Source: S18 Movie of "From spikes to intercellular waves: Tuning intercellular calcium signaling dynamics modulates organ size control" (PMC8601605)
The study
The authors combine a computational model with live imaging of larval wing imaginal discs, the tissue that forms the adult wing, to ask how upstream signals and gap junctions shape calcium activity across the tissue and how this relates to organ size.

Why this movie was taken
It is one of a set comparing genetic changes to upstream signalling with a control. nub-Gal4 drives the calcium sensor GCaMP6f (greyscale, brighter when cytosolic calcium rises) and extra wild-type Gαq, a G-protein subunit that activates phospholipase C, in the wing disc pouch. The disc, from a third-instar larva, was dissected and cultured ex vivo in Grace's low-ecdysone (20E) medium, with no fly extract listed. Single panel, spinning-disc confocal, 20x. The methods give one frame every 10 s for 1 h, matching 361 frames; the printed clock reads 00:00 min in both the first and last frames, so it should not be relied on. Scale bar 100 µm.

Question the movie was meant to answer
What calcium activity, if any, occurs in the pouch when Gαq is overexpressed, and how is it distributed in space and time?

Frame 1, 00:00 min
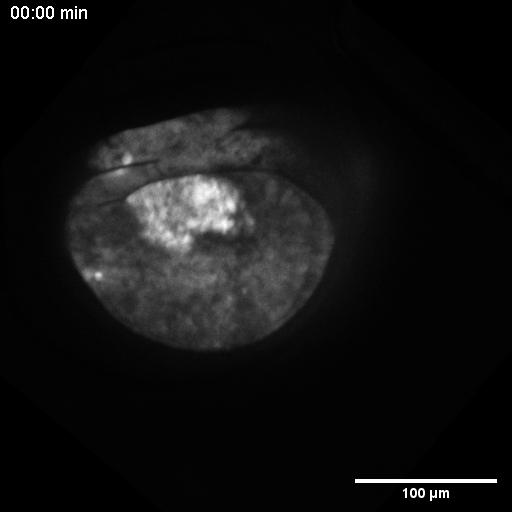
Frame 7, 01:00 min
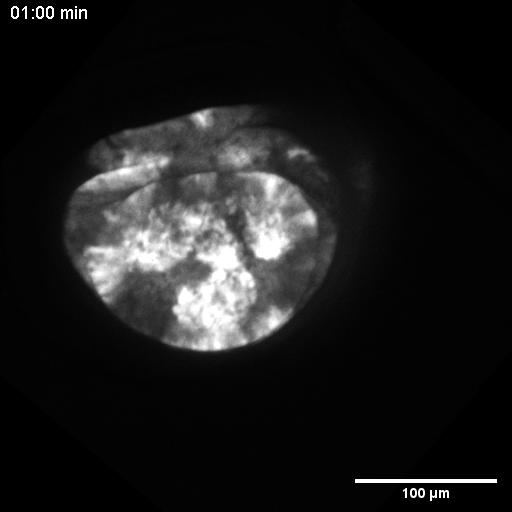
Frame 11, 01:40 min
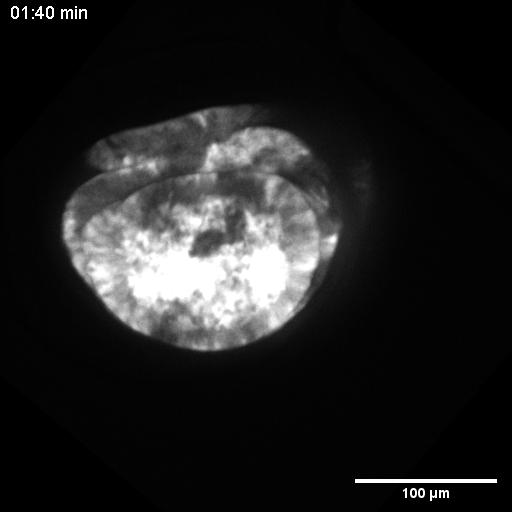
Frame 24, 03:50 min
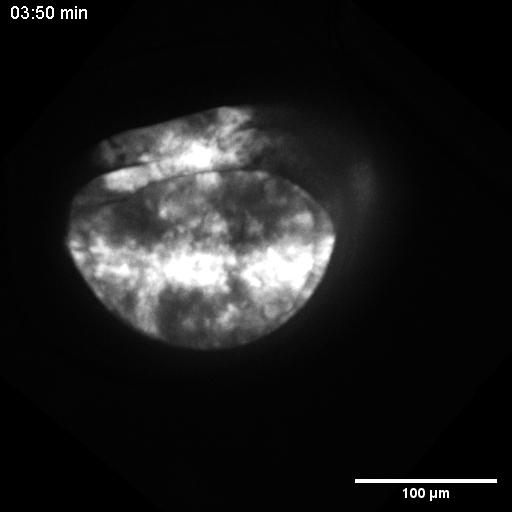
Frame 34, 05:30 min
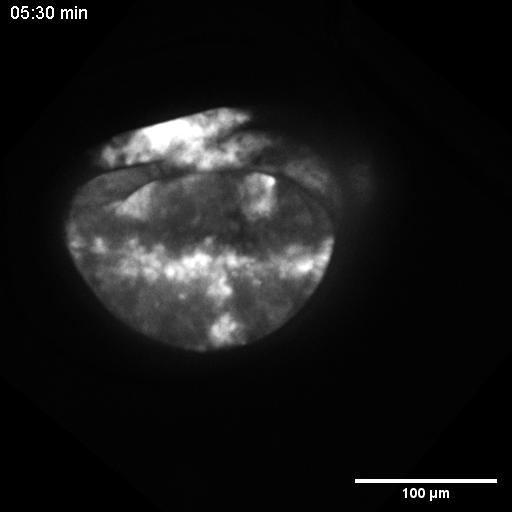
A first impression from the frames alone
A hidden transverse line where waves stop, stretch out or hand over, splitting the pouch into two partly independent halves. Seen: a thin dark stripe lies at nearly the same place between fold and core in many unrelated episodes (around 01:00, 06:50, 09:50-10:10, 41:00, 42:50, 58:10). The saturated core ends on or near this line at 29:10, 39:40, 41:00 and 54:50-56:30. In the outer flank, a narrow bar lies along its continuation at 27:20 and again at 37:40, and the wedge at 29:00-29:10 has its straight inner edge there. Both slow long-axis passages become a transverse bar near the line (36:40-37:40 and 51:20) before the core fills. The halves can be in opposite states: one silent at 53:00-55:10 while the other is high, and largely reversed at 58:10. Some activity does cross (10:10, 12:00, 53:00), so this is not a complete barrier. Established: gene expression and signalling differ across the wing disc's anterior-posterior boundary, which runs perpendicular to the dorsal-ventral boundary. Inference: the line may be that boundary or a nearby zone of weaker coupling or lower excitability. A shallow groove or thinner tissue is the main alternative, since the stripe is also dim at rest. The notes treat these stops as transient refractoriness, which does not explain why the place recurs.

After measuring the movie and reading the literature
Calcium waves often lag near one wing-disc stripe
In one fly wing disc with extra Gαq, calcium waves often lag near a fixed, faintly dark stripe about two thirds of the way toward the posterior side, but early waves pass it freely, other places delay waves as much, and the cause is untested.

What would decide this is missing: no anterior-posterior marker, z-stack, coupling test or second Gαq disc. The one significance test available, a block permutation, gave p=0.06-0.08. What follows describes one disc.

Seen: a faint dark stripe runs dorsal to ventral about two thirds of the way from the anterior edge, in 3 of 3 row bands and 8 of 8 time blocks, while tissue there moves only a few pixels. It is a fixed feature.

Waves often lag near it. In the core, 4 of 5 waves took at least 100 s to cross the 22 pixels just posterior to the stripe; most other core stretches delayed 0-1 waves, but an anterior stretch delayed 3 of 5. In the ventral flank the count is 3 of 8 at the line, no better than 3 of 7 further posterior. Mean delay peaks at the line ventrally and is high in the core, yet the core's largest peak is far anterior and the dorsal flank has no excess. Among 981 lines, this position has the lowest correlation across it over the whole movie and in the second half, not in the first, and the best line shifts by about 20 pixels between thirds. Static fronts are commonest there away from the margins, by a modest margin (22 of 287 segments). In the core, delay rises from 3.4 frames (3.0 elsewhere) to 12.9 (3.2 elsewhere), and late in the movie the two sides are anticorrelated. Early waves pass freely.

Untested: the cause. The axes printed in Figure 5 make the stripe's direction and place compatible with the anterior-posterior border, nothing more. A shallow groove would also be dim and add apparent delay. With so few waves, chance recurrence of collisions or circulating waves is a serious rival. Dimness alone is not enough: another dark dorsal stripe has no outstanding delay.

No other movie shows the whole pattern. In S3, about 4 of 8 waves have a straight ventral edge near 0.55-0.61 of pouch width by eye, with a small delay bump, but nothing in its core or dorsal flank; S4 has no such line; S15 and S17 are largely silent.

The source text passages describe periodic waves without a line, although the Figure 5D' kymograph of this disc shows the change of slope. The nearest paper opened, PMC5317010, reports waves stopping at the pouch-hinge border. What would be new is a leaky delay zone inside the pouch. I rate it a real stripe, a suggestive delay, and an unknown identity.

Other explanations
Chance recurrence of wave collision, refractory block or circulation (about 30%): only about 5-8 waves per band; waves late in the movie cross in opposite directions in core and flanks; other zones delay as much; p=0.06-0.08. Against: coincidence with an independent resting stripe.
Shallow groove or thinning (about 25%): the stripe is dim at rest along its whole length in 8 of 8 blocks, and a groove hides cells and adds apparent delay. Against: dip depth hardly changes while delay grows. Untested without z-stacks.
Provein or expression stripe: another dark dorsal stripe at x≈175 has no outstanding delay, so dimness alone does not cause delay; the main stripe could still be such a stripe.
Drift, saturation, repeated frames: unlikely; local motion ≤3 px in x, no identical neighbouring frames, saturated pixels ≤1% of image in sampled frames. Focus step at the line was not testable.

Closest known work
Nearest opened: PMC5317010 (Balaji 2017; matched passages): pouch waves fail to cross dorsal and ventral hinge borders, even in early third-instar discs where folds are only starting, and patterned domains are suggested to restrict spread. Same: fixed place where waves stop. Left as new: a leaky delay zone inside the pouch, perpendicular to the long axis.
PMC4980486 (Restrepo & Basler 2016; matched passages): a wave runs along the A/P axis and recruits the whole pouch (against a general A/P barrier); a wave stops at an inx2 mutant clone border.
PMC8024891 (Emmons-Bell 2021; abstract and matched passages): cells just anterior to the A/P border are more depolarised; no calcium-wave result in passages read.
PMC5126554 (abstract only): A/P folds are normally suppressed, appear in omb mutants; relevant to the groove rival.
From memory, not opened: Weir & Lo (1980s) on dye-coupling restriction in wing discs; Brodskiy et al. 2019 on A/P calcium patterning. Both could lower novelty further.

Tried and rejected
First registration wobbled a few px with activity and the second mis-tracked the right margin; later delay analysis used raw frames with a y shift. A first line scan gave no output, rerun in a check. Whole-movie discordance put x=236 first only in the ventral band (rank 1/26), 4/35 core, 9/37 dorsal, and 17/37 for all rows in frames 0-90. Rejected: a line equally strong in all episodes. Rejected on recount: a ventral delay unique to the line (3 of 8 vs 3 of 7 at 260-282). S3 dorsal and core bands and S4 gave no matching line.

